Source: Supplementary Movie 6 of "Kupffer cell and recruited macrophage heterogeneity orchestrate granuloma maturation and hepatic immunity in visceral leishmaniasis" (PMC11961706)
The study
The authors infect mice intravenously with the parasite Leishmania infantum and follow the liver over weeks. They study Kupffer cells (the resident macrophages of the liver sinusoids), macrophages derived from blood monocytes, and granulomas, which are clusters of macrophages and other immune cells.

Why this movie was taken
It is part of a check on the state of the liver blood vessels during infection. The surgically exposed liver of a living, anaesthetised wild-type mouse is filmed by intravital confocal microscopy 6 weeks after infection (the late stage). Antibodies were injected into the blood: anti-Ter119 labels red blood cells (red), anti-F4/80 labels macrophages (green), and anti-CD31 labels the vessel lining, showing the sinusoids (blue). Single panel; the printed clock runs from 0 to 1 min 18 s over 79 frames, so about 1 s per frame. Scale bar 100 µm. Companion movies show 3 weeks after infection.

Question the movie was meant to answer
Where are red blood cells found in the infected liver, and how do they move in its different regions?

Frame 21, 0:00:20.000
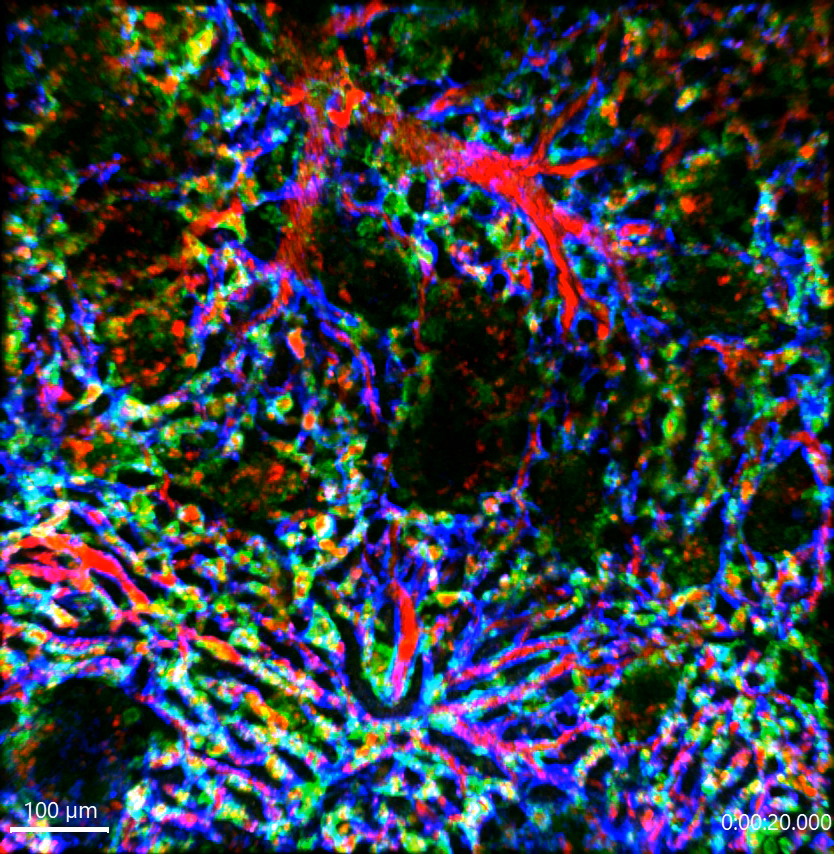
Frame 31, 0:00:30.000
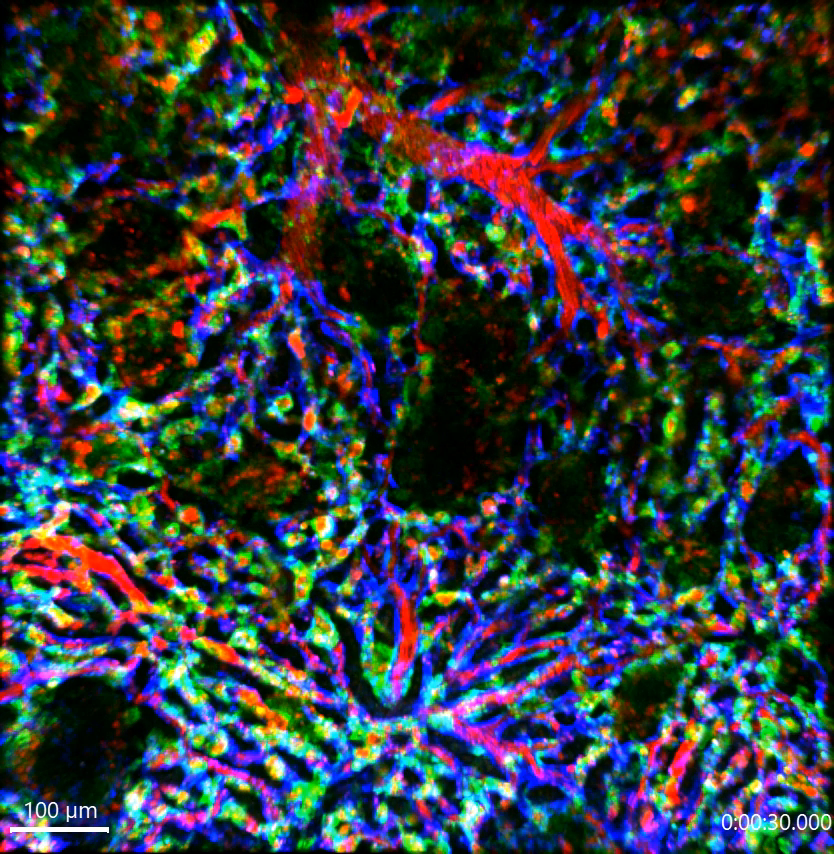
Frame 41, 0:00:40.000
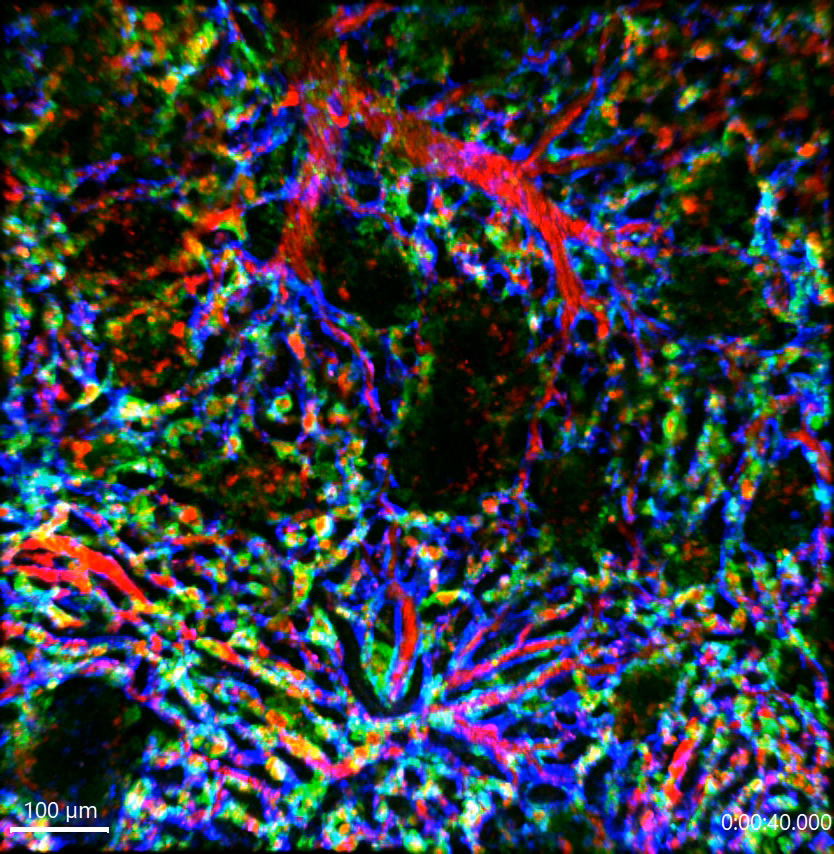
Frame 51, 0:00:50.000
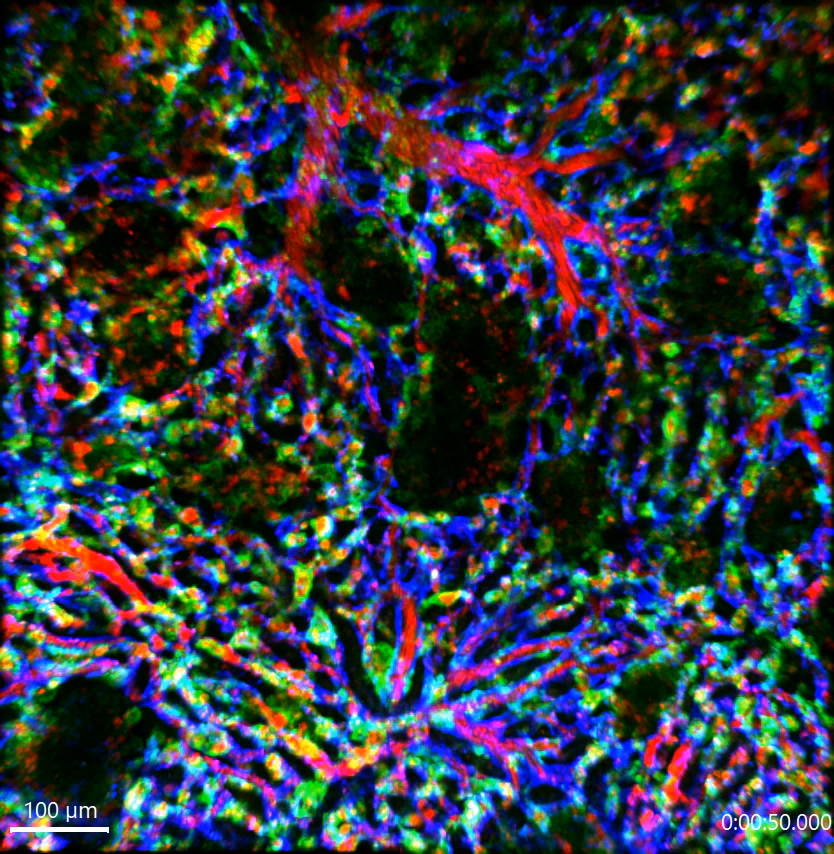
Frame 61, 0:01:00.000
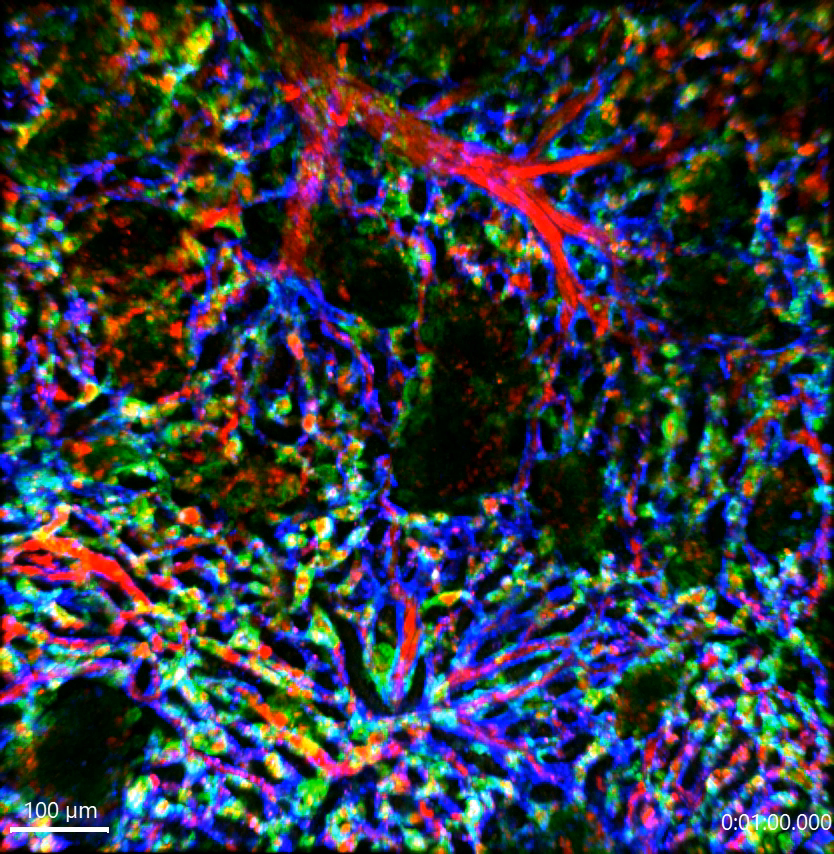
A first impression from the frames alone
Red cells pack a sinusoid within about 1 s, stay held for about 27 s, then release within about 1 s. Frames: Ter119 columns are sparse before 26 s. A dense column of about 60 µm is then present and keeps its outline to 53 s; by 54 s it has broken into scattered cells while neighbouring F4/80 cells look the same. Inference: this is an all-or-none gate rather than gradual slowing. A leukocyte, swollen macrophage or contracting endothelial or stellate cell could plug and then free the outlet. It happens far from the largest lesion, so lesion compression alone does not explain it. Background does not describe reversible jams.

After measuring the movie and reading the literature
Red cells jam, then clear, one liver sinusoid
In one infected mouse liver, one tiny blood channel filled with red cells within about two seconds, stayed at least partly packed for about 27 seconds, shrank from one end and then cleared; the cause was not seen.

The cause of this event cannot be tested here: there is no line scan, z-stack, uninfected control or label for likely plugging cells. What can be said concerns 1 event in 1 field of 1 mouse.

Liver sinusoids are narrow, joined channels. At the lower right of this 6-week liver, one segment about 75 µm long fills with red cells, holds and clears. Its red signal rises from 70 to 219 over frames 25-28 and falls from 150 to 96 between frames 54 and 55. A search of the whole field for complete held pulses found only this segment, with a 28-frame hold. No image jump accompanies filling.

The hold is likely but not certain. Fluctuation inside the segment falls to a third and is below that of the vein and rosette vessel at equal brightness. Yet it equals the field median, and 57% of pixel-frames are saturated, so slow creep is possible.

The all-or-none gate is not supported. The upper third empties from frame 40 and is clear by frame 50; a side branch carries red by frame 48; the rest clears at frames 54-55 with a flickering remnant. In frame 26 a clump appears at the adjacent hub, with red at both ends of the future column. No plugging cell is seen arriving or leaving. The F4/80 cell at the upper end does dim by 17% at filling, but it dims likewise at frame 7 when red passes without a jam. A gate is therefore not excluded.

A rim sinusoid about 90 µm away loses its red cells as the segment fills (162 to 39 in frames 26-28), 1 of 8 step-downs found blind. This suggests diverted flow. Against it, the vessel does not refill at release, only partly from about frame 62, and the link was noticed afterwards.

Short fills and clearances also occur at 3 weeks: 4 in 13 s against 29 in 71 s here. That movie is too short for a 27 s hold, and infection cannot be credited. Ter119 antibody in the blood might clump red cells; this is untested.

The paper reports static red cells beside F4/80 cells in sinusoids and plots collapsed tracks (Supplementary Fig. 3a), not a reversible jam. Brief stalls in healthy brain capillaries and intermittent flow near Listeria lesions are known. What remains new is one timed liver example, most simply a slug of red cells lodging and clearing in steps. Line scans in uninfected livers, without antibody on the red cells, would be the next test.

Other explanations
(a) Active gate by a leukocyte, F4/80 cell, endothelial or stellate cell: about 18%. For: an F4/80+ cell at the upper end overlaps the red and its green signal dips from 174 to 145 at filling; a magenta object lies inside the column throughout. Against: a similar green dip at frame 7 without a jam; only a small fall at release (149, 148, 143, 138 in frames 52-55); stepwise clearance; the magenta object is also present when flow passes. Candidate leukocytes and stellate cells are unlabelled, so this is not excluded.
(b) Ter119-induced red-cell clumping as main cause: about 12%, and a possible contributor. For: intravenous Ter119-PE and a clump before filling. No direct test; two searches found no paper on it.
(c) Dense but still flowing stream: about 8%. For: saturation and fluctuation equal to the field median. Against: lower fluctuation than the vein and rosette vessel.
(d) Focus or display artefact: about 3%. Against: neighbouring vessels change in opposite directions at the same frame, no image jump, drift gradual. Caution: red and blue are anticorrelated in vessels generally (median -0.15; column -0.44), so lumen blue is not a pure wall signal.

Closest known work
Nearest by event: PMC12340613 (opened): brain capillaries stall and restart spontaneously, mostly briefly, in healthy mice; different organ. What is left as new is one timed example in a liver sinusoid of a late Leishmania-infected mouse.
Nearest by setting: PMC5958313 (opened): Listeria foci in mouse liver exclude flow, with a transitional zone where flow is 'absent or intermittent'; dextran, no single-sinusoid timing in the passages read.
PMC11961706 (opened): the source; static red cells near F4/80+ cells inside sinusoids, no time course.
PMC1550823 (opened): septic rats, slower sinusoidal red cells and 'thrombotic sinusoids' rising to 11%; bulk measures.
PMC2837408 (opened): Leishmania donovani granulomas by intravital 2-photon; passages read concern cells.
PMC7527534 (opened, review): dextran monitoring of sinusoidal flow.
From memory only, not retrieved: 1990s in vivo microscopy of intermittent liver sinusoid flow (MacPhee, Schmidt and Groom); a check did not find it.

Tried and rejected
Splice or drift jump at filling: rejected. All-or-none release: rejected, upper third clears first. Unchanged F4/80 at filling: not strictly true, a 17% dip that also accompanies red passage at frame 7. Late-stage-specific rate: not supported; 4 short events at 3 weeks against 29 here at similar rates. Movie 7 as a repeat: same recording, zoomed away. Stabilisation of movie 4 failed on its earliest frame, so raw frames were used, drift under 1 px. Neighbour as a mirror of the jam: only onset matches.

